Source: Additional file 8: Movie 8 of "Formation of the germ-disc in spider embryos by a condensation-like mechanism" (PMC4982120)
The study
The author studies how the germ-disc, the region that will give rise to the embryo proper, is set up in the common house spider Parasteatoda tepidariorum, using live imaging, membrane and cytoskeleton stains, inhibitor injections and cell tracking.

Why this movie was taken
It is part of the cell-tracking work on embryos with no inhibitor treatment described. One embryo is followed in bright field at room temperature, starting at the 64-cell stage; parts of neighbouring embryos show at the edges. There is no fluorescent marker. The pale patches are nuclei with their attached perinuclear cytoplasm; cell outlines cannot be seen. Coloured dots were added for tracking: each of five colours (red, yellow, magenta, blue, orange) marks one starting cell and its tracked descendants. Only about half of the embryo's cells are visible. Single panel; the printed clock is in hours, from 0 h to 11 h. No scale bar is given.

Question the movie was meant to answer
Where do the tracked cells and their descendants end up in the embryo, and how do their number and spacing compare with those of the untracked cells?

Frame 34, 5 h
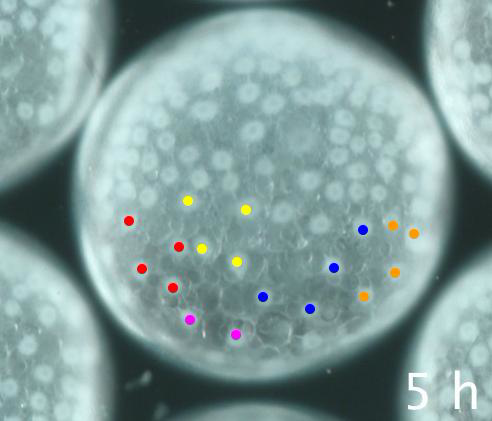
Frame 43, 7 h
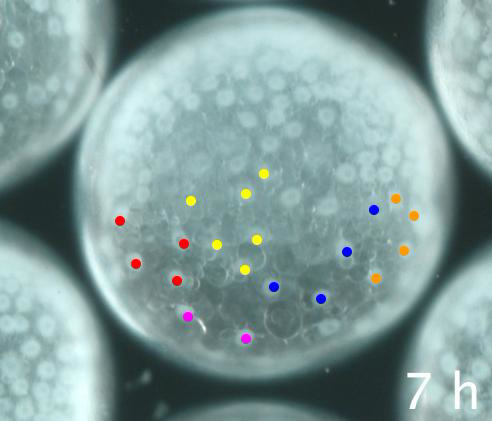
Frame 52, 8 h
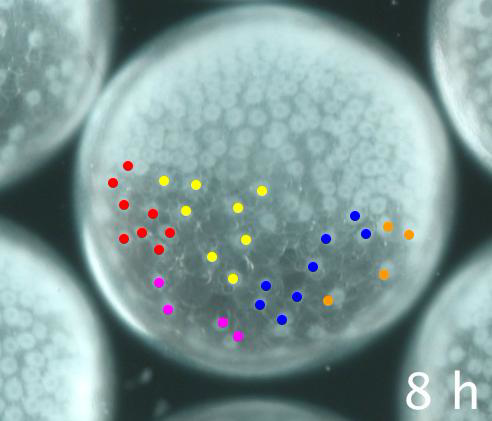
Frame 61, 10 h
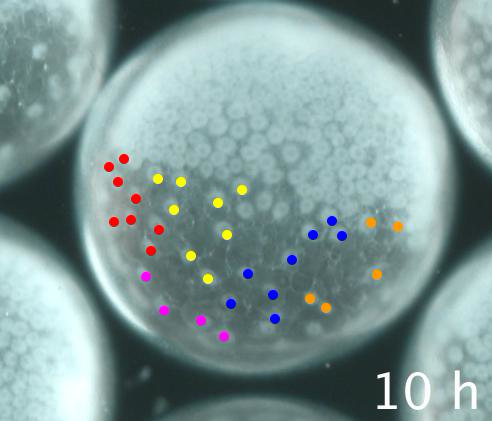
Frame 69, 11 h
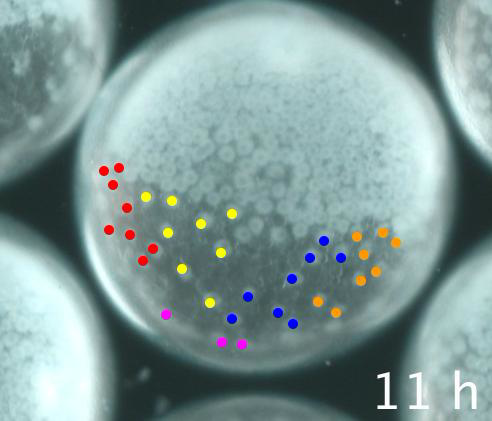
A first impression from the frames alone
One clone straddling the border compacts at its disc end and stretches at its yolk end. The three blue nuclei nearest the disc draw together between about frames 53 and 63, while the lower four spread apart. In the lower four, nuclei of the two different sister pairs farthest apart go from roughly one sister spacing to more than twice that by frame 69, yet each sister pair keeps nearly the same spacing. The clone becomes a file pointing at the disc edge. Opposite behaviour in close relatives suggests position at the border, not ancestry, sets whether cells compact. This refines the notes' view that tracked spacing is unchanged overall. Movement toward the margin would shorten projected distances, so it should not create the lower stretch in that direction.

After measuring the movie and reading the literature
Yolk-end "stretch" starts from a temporary low
In one spider embryo, four related nuclei over the yolk seem to spread while their relatives near the embryo-forming disc draw together, but the spreading is measured from a moment, just after a division, when the nuclei were unusually close, and their pair spacing ends no wider than before that division.

What could not be tested comes first: cell outlines are invisible, no other opened movie follows both ends of a border clone this late, and position is confounded with sublineage. What follows concerns one clone in one embryo.

As the germ-disc condenses, the blue clone lies between the dense disc and the yolk. The first reader saw its disc-side nuclei gather and its yolk-side nuclei spread, and inferred that border position, not ancestry, decides.

The raw changes are seen. On a fitted sphere the upper triangle halves (417 to 213 px2, f53-f63), the lower quadrilateral nearly doubles (679 to 1256), and the widest-moving lower cousins go from 25 to 62 px by f69. Dot jitter is about 1 px. But one of two lower sister pairs widens, the clone becomes less file-like (3.8 to 2.5), the stretch axis ends roughly along the disc edge, and the clone abuts rather than straddles it.

The starting frame matters most. Lower pair-centre spacing was 51.4 +/- 2.1 px over f29-46, fell to 26 at f53-54 around the divisions at f50-51, then returned to 48 by f69. Measured from f57-59, local spacing changes only 1-11%. So the dramatic stretch begins at a minimum. Mitosis as the cause is inferred from timing, and the wider count does not make it a rule: 5 of 21 dividing pair-groups dip comparably and 2 of those 5 recover at least half (red excluded for linking errors).

Upper compaction fits the known condensation, since pair-centre spacing ends near 37 px from about 50. Yet it had already touched 37 at f47, rebounded to 51, and fell again, and the triangle relaxes after f66.

Some evidence favours the reader. Spacing change rises with distance from the edge (rho 0.64; 0.52 without blue), and over-yolk magenta pairs widen in both movies (68 to 84; 54 to 80). Against this, the correlation drops to 0.44 and 0.36 with the later baseline, was -0.09 without blue using a faulty automatic edge that I then redrew by hand, and other Movie 7 magenta pairs shrink or hold.

The paper already reports shrinking disc cells, enlarging extra-embryonic cells and nuclei approaching without division. Fig. 4e-h shows this embryo at 0, 2, 4 and 11 h, skipping the minimum; Fig. 6 draws the size contrast. What is left as new is small: one spacing series and a warning about its baseline. Membrane labelling, compared at matched times after division, would settle whether a graded strain exists.

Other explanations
(a) Border position sets compaction versus spreading; about 30% as a real graded effect beyond the baseline problem. For: rho 0.64 over 28 dots, 0.52 without blue (20 dots); over-yolk magenta pair-centres widen 68 to 84 px without a preceding trough, and a Movie 7 magenta pair 54 to 80. Against: 0.44 and 0.36 (non-blue p=0.115) with f57-59 baseline; local magenta ratios only 0.99-1.10 and not rising outward; other Movie 7 magenta pairs shrink (67 to 49) or hold (41 to 43). Automatic edge gave rho 0.30, non-blue -0.09; it failed at the left limb and I redrew it by eye after seeing that result, so p values are nominal; dots also share neighbours.
(b) Genuine enlargement of extra-embryonic cells, as the paper reports: about 35% as a contributor to the lower spread. Lb-Rb rises to 61 px and quadrilateral area stays high. Needs membrane labelling; cannot be run here.
(c) Curvature or rotation: under 5%; spherical correction keeps the effect, though all dots shift late (f66-69).
(d) Dot error: under 5% for blue; an orange dot is visibly off its nucleus near f52-55.
(e) Ancestry: not testable. Upper (U1-U2, U3-M) and lower (La-Lb, Ra-Rb) are different sublineages, so position and ancestry are confounded.

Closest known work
PMC4982120 (opened; nearest): same embryo. Reports disc condensation, enlarged extra-embryonic cells, nuclei approaching without division, and daughters that separate and re-fuse. New here: only an n=1 spacing series for one clone, with a baseline caution.
PMC9535882 (opened, passages): tracked cell-density shift to the germ disc, and a boundary that fails in knock-down. Same tissue shift; the passages read give no within-clone spacing.
PMC9574639 (opened, passages): review; small-celled disc and large squamous contra-orbital cells. Same outcome, no clone measurement.
PMC7082966 (opened, passages): review of clone labelling.
PMC9259616 (search opening only, not opened): cricket nuclear speed varies with local density; distant parallel.

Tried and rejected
General post-mitotic approach-and-rebound: rejected as a rule, 5 of 21 dip and 2 of 5 recover at least half. Red pair-groups: dropped from counts because of linking error; their apparent results (dip 0.45 with recovery 0.03; dip 0.82 with recovery 0.61) are unreliable. Projection artefact: rejected. Dot noise: about 1 px. Automatic edge: failed at left limb. Cell elongation: not testable in bright field. Movie 9 has two nuclei; Movie 4 fades, defocuses and repeats 350 min frames, so neither was measured.

